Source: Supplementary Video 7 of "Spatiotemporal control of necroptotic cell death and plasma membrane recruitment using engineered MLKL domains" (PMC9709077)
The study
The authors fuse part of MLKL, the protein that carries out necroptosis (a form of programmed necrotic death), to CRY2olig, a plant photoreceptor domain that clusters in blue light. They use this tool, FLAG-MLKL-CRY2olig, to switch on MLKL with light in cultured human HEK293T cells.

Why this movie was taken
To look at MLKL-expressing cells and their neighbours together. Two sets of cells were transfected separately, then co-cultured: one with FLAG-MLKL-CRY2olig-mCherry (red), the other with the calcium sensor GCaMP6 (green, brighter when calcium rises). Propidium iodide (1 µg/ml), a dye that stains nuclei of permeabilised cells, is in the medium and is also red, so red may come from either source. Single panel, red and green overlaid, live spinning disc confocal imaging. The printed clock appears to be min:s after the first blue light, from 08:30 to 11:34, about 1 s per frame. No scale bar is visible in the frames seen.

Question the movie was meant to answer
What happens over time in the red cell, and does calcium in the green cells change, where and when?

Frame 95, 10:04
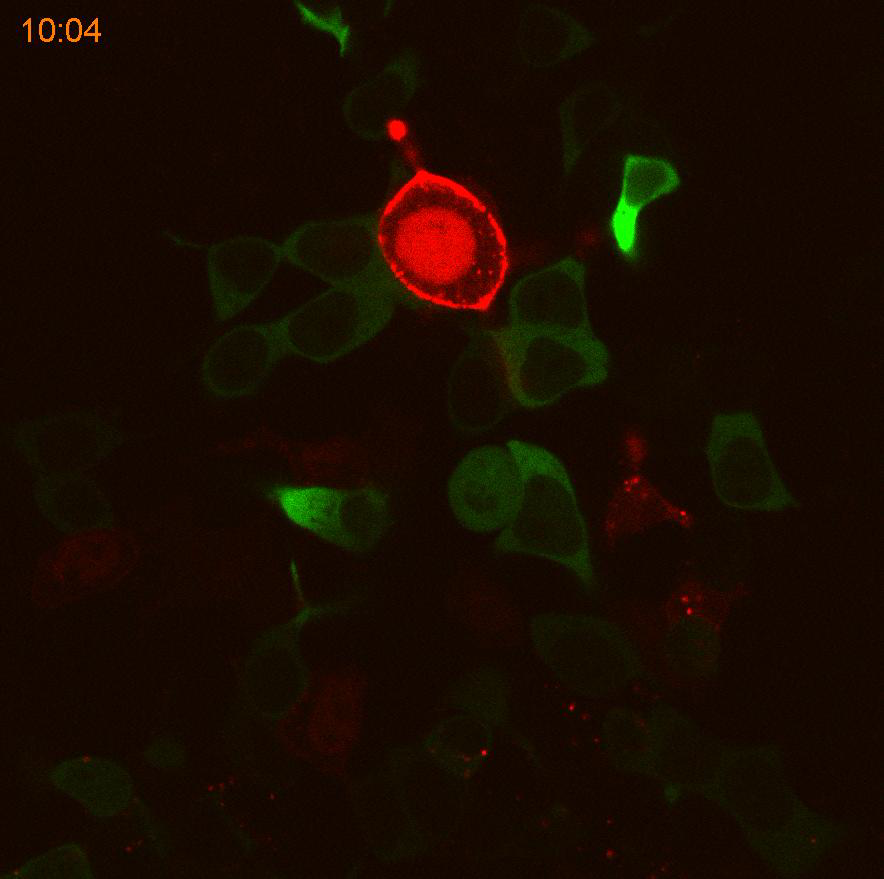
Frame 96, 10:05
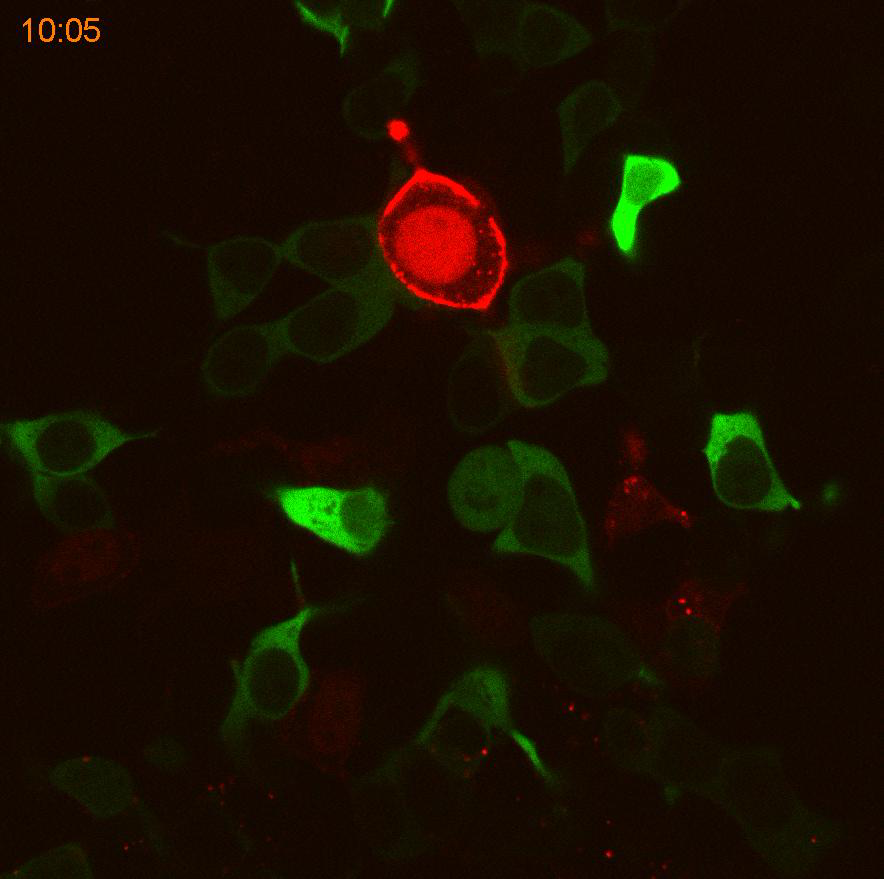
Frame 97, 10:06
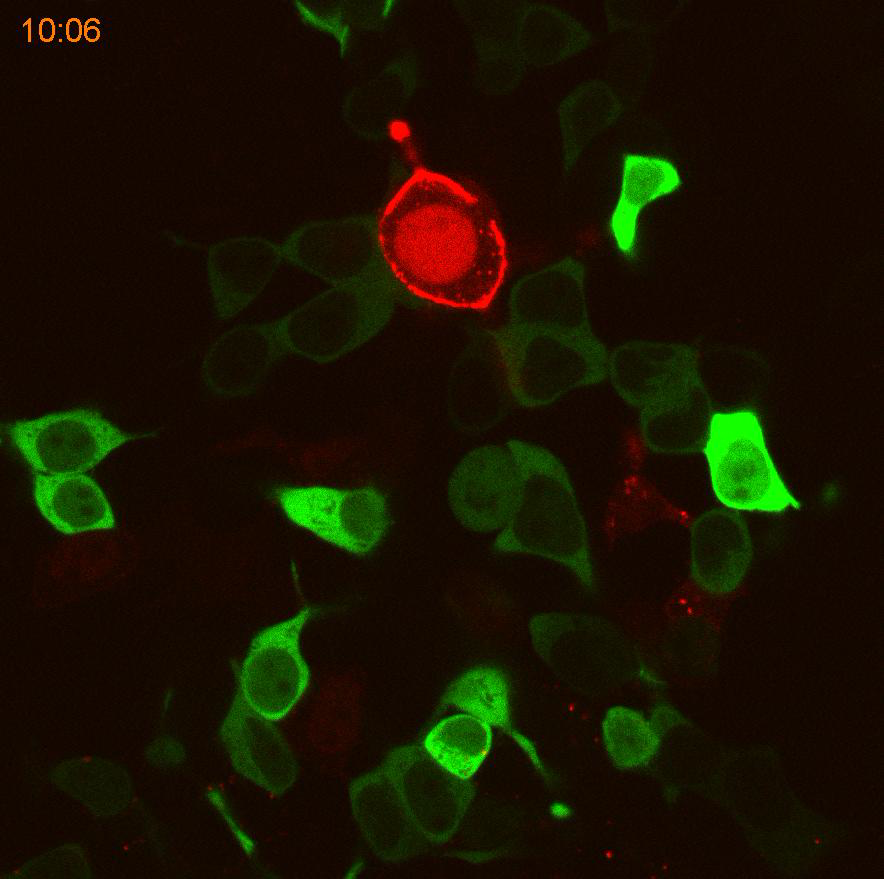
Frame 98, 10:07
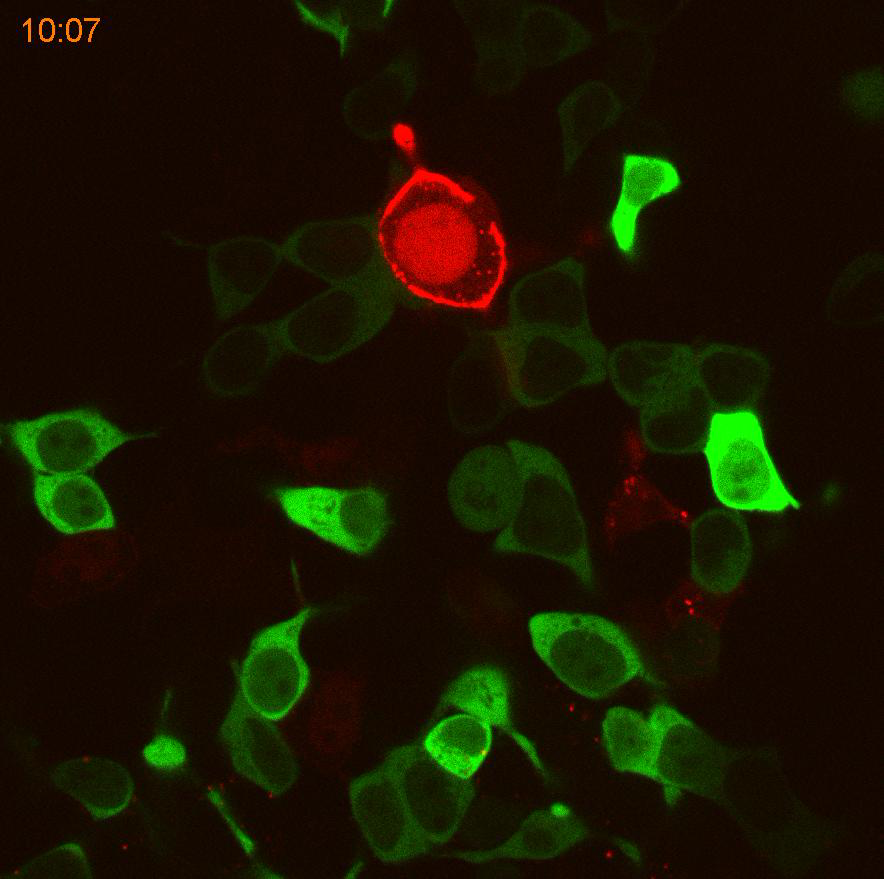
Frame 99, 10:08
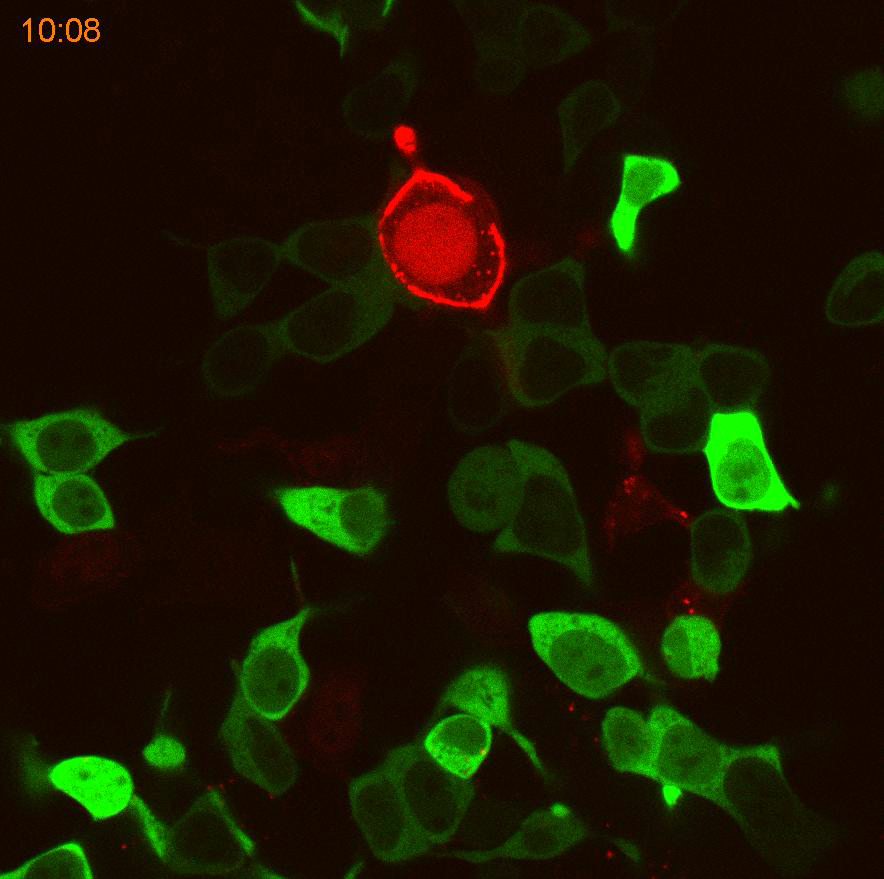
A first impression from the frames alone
One failing MLKL cell is followed within a second by a field-wide calcium wave. The frames show a bulge and rim split at 10:03 to 10:04. Calcium rises in a ring of near GCaMP6 cells in the same second or the next, and cells about seven diameters away respond by 10:08 to 10:11. Cells that share no visible contact with the MLKL cell respond. ATP or a similar small molecule is an inference; relay by responders is also possible. The rough reach (about 2, 3 to 4, 5 to 6, 6 and 7 cell diameters in successive seconds) may slow with distance, and that shape could separate diffusion from regeneration. A single rupture event and no MLKL-free control leave causality open.

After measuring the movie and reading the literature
Bursting cell sends calcium wave through its neighbours
When one light-killed MLKL cell tears open, calcium rises in the sensor cells around it within about seven seconds, nearest first; the source paper already reports this and attributes it mainly to released ATP, and the timing in this single event is compatible with diffusion.

What carries the wave cannot be tested in this movie: there is one rupture, no MLKL-free or light-off control, and no blocker. What is seen is clear. A light-driven MLKL cell stays intact for ten minutes, then its rim opens at 10:04, one frame later than the first reader said. Mean green is flat until 10:03, nearly triples by 10:10 and returns to baseline within about 30 s. Of regions outlined before the wave, 19 of 19 respond with a strict outline and 18 of 20 with a loose one, against 1 of 114 and 7 of 120 quiet windows. Drift and repeated frames are excluded.

The response runs outward. Median half-rise is 1.6 s after the last fully quiet frame within 300 px of the tear (15 regions) and 5.8 s beyond 600 px (4 regions), with wide overlap between. Cells with no visible contact respond. The reader's hope that front shape would separate diffusion from relay is not met: from the tear the exponent is 2.1 with an interval of 0.7 to 4.7. Slowing is firmer only from an origin fitted to the same data. A single ATP burst could reproduce the timing under assumed pixel size and ATP content, so relay is not needed, though not excluded.

Video 8 repeats the coupling with another sensor in 3 of 3 measured areas, but without a resolved near-to-far order. Video 3, without rupture in the frames seen, shows a slow sustained rise.

The source paper already makes the claim, cites this video, adds Fig. S2, and shows that apyrase removes the response in unattached but not attached cells. It does not plot onset against distance. The nearest outside paper opened reports a slowing, ATP-dependent wave from one injured endothelial cell; astrocytes show a similar near and far split. What remains is a modest kinetic detail from one event.

One loose end remains. Onsets point to the lower-left of the dying cell, not the visible tear, in 35 of 35 leave-one-out fits and with distant regions alone. Two contact cells on that side flash before rupture. However, dropping three regions narrows the difference, an unseen tear or medium flow would explain it, and the small rise one frame before the tear is no larger than five earlier jumps nearby. It is a lead, best tested by volume imaging with an ATP sensor, with and without apyrase.

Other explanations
1. Regenerative relay by responders: about 15%. For: a linear front from the tear is not excluded, and regions at equal distance differ by several seconds. Against: slowing from the fitted origin, feasible simple diffusion, no second wave. Not tested directly.
2. Gap junctions as main route: under 5% for separated cells, since apyrase blocks those. Possible for attached cells, which apyrase spared.
3. Shutter, gain or focus artefact: under 2%. Against: ordered onsets, no drift, stable red background.
4. Coincident spontaneous activity: under 2%. Single-cell flashes exist, but quiet windows reach the rule in only 1 of 114 tests with strict outlines.
5. For the lower-left origin: medium flow, uneven receptor or sensor levels, spatially correlated responses (my simulation assumed independent noise), or a second tear outside the focal plane. None can be excluded.

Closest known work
PMC9709077 (source, opened): same event and the apyrase test; front timing with distance is left.
PMC13738708 (opened; 2,827 characters available) is the nearest outside paper: single-cell laser injury in endothelium gives a slowing wave ending near 197 um that needs extracellular ATP, with kinetics consistent with ATP diffusion; the first ring differs and is blocked by carbenoxolone. Left as new: the same kind of front after MLKL rupture, measured in one event.
PMC5640625 (opened): astrocyte waves spread by gap junctions near and ATP diffusion far, sensed by HEK293 cells with GCaMP2; trigger is mechanical. It argues for continuous rather than single-burst ATP release, unlike my model.
PMC4686426 (opened): wounding MCF-10A gives an apyrase-sensitive calcium gradient; 300 um wound, peak size rather than front timing.
PMC7781602 (abstract only): relay theory.
A recalled paper on wound waves by release and diffusion was not found; a lead only.

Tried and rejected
Drift, duplicate frames and global gain change rejected. The tear as exact origin fits worse. Linear and squared fronts are not firmly separated from the tear. A pre-tear release at f94 was tested against quiet frames and dropped. Two runs failed and were redone (replaced by 17 and 23). Fixed interior boxes in Video 8 gave an onset in only 1 of 5 areas; the edge mask that replaced them was chosen from response frames, so it gives timing, not significance.

